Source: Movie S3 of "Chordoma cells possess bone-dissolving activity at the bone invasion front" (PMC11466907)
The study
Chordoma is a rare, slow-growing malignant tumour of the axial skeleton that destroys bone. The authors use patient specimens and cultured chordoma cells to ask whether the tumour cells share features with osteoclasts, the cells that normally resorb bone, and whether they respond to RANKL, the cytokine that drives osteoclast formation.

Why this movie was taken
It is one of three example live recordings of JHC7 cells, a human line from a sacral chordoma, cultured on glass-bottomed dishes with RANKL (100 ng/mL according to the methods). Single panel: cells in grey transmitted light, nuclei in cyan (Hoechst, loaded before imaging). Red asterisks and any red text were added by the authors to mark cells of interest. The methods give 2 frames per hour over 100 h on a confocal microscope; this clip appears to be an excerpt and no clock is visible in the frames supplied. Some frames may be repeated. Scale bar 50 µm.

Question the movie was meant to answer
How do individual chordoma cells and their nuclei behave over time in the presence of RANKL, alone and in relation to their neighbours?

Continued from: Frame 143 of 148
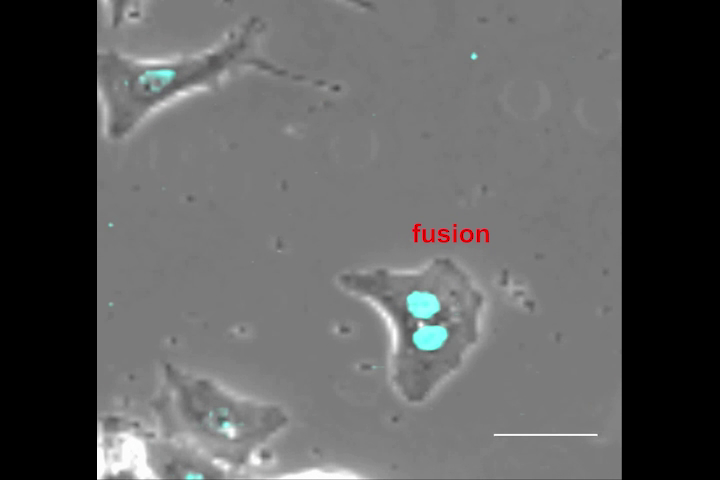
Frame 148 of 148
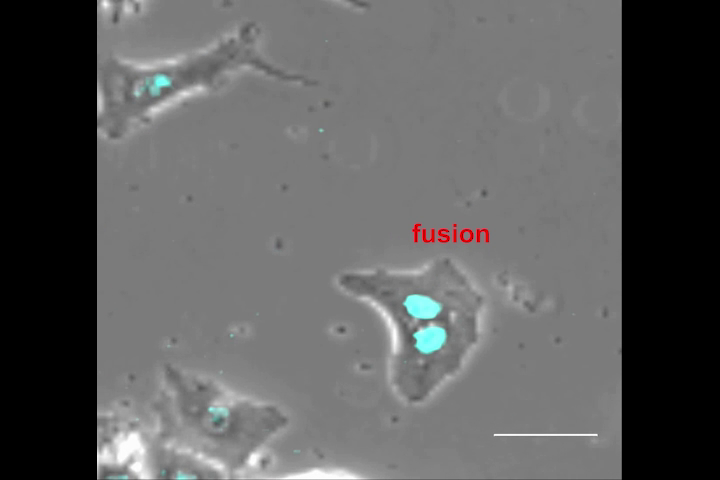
The fused cell ends the movie as a stable binucleate cell, roughly 14 h after its boundary vanished if each distinct image is half an hour. Its nuclei stay about 16 µm apart, and their turning has nearly stopped. The upper nucleus lengthens slightly while the lower one looks more compact, so each may be deforming within a shared cytoskeleton, though Hoechst outlines are imprecise. Granules still sit between them and no seam returns, which favours lasting cytoplasmic union without nuclear fusion. The old feet also hold.

The daughter cell withdraws its stretched rear thread by about 10 µm, almost all in the last step, as expected when tension outlasts tip adhesion. Its nuclear signal shifts back and forth, so there is no clear net advance.

The lower-edge cell loses the bright body beside its nucleus, leaving a dark, round one there, so my vacuole reading is now less certain.

The movie supports one merger of two cells after prolonged contact, while other touching cells separated. The pair's ancestry lies before the recording, so they may have been unrelated cells or old sisters rejoining. The movie does not show that RANKL caused the merger or that the product resorbs bone.

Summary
JHC7 cells grip the glass, pull against their adhesions and move as protrusion and rear release alternate. Most images are shown two or three times: the 148 frames hold 68 distinct ones, so at two images per hour the movie spans about 33.5 h.

The two marked cells began as separate, one-nucleus neighbours. From frames 13 to 72 (about 3-16.5 h) their contacts spread, partly reopened, then zippered around a shrinking gap. Between frames 84 and 86 (18.5-19 h) the gap and most of the seam vanished within one half-hour step, and texture became continuous, very probably because the cells fused. Their nuclei, already nearing each other, drew from about 28 to 14 µm apart by frame 103 (23.5 h), rotated as a pair and stayed distinct to the end, while the outer feet held. Actomyosin or microtubule motors could move them.

Nearby, a cell rounded by frames 17-19 (4-4.5 h) and very probably divided by frame 21 (5 h); one daughter respread, touched its probable sister by a thin arm from about frame 37 to 66, let go and migrated. The lower-edge cell probably divided too. Two overlapping spindle cells showed separate bodies and a wide cleft by frame 41 (9.5 h).

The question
The movie answers the question partly. Alone, JHC7 cells spread, migrate and reverse polarity with one visible nucleus each; one very probably divides and another probably does. In contact, they can slide apart or, as in the marked pair, probably fuse. Frames 1, 19 and 41 show two nuclei beside a persistent gap, 72 shows the seam, 89 shows its loss, and 103-148 show a lasting nuclear pair. No mitosis precedes the binucleate state, so the two nuclei did not come from a division in view. Reopening of a bridge left by an earlier division is not excluded. In a companion recording (Movie S4), one pair labelled as fusing consists of the two daughters of a mitosis about 16 h earlier; they stayed pressed together across a bright cleft until it disappeared. Without a membrane or cytoplasmic marker, fusion is inferred. One event without an untreated control cannot show that RANKL caused it or that the product is osteoclast-like.

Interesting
1. Contact was not enough for fusion, and kinship may matter. The spindle cells and the probable sisters touched and separated, while the marked pair merged after long, broad apposition and the Movie S4 sisters merged too. In Hodgkin lymphoma, tethered sisters re-fuse after incomplete cytokinesis [PMC5432067], and in myxofibrosarcoma lines most multinucleation came from division without cytokinesis [PMC2669054]. This differs from osteoclast precursors meeting and fusing. I am confident of the contrast and of the S4 lineage, unsure of the marked pair's. Mix cells carrying two different cytoplasmic labels, track lineages and midbodies, and block candidate fusogens with and without RANKL.

2. The merged cell draws its nuclei together, turns them and keeps them paired, suggesting active positioning. About half of the initial approach came before the gap closed, so shared cytoplasm may not explain all of it. I am fairly confident of the motion, not the mechanism. Label centrosomes and microtubules, then inhibit dynein or myosin II separately.

3. Neither marked cell visibly divided, and their nuclei stayed strongly Hoechst-positive. Signal fell sharply in the triangular cell across its division and in the lower-edge cell across its rounding, as dye and DNA shared between daughters would predict. The fusing pair may therefore be slow-cycling or arrested. Confidence is moderate for the second division and low for arrest, because focus and flicker affect Hoechst. A FUCCI cell-cycle reporter, EdU and calibrated DNA content would test this.

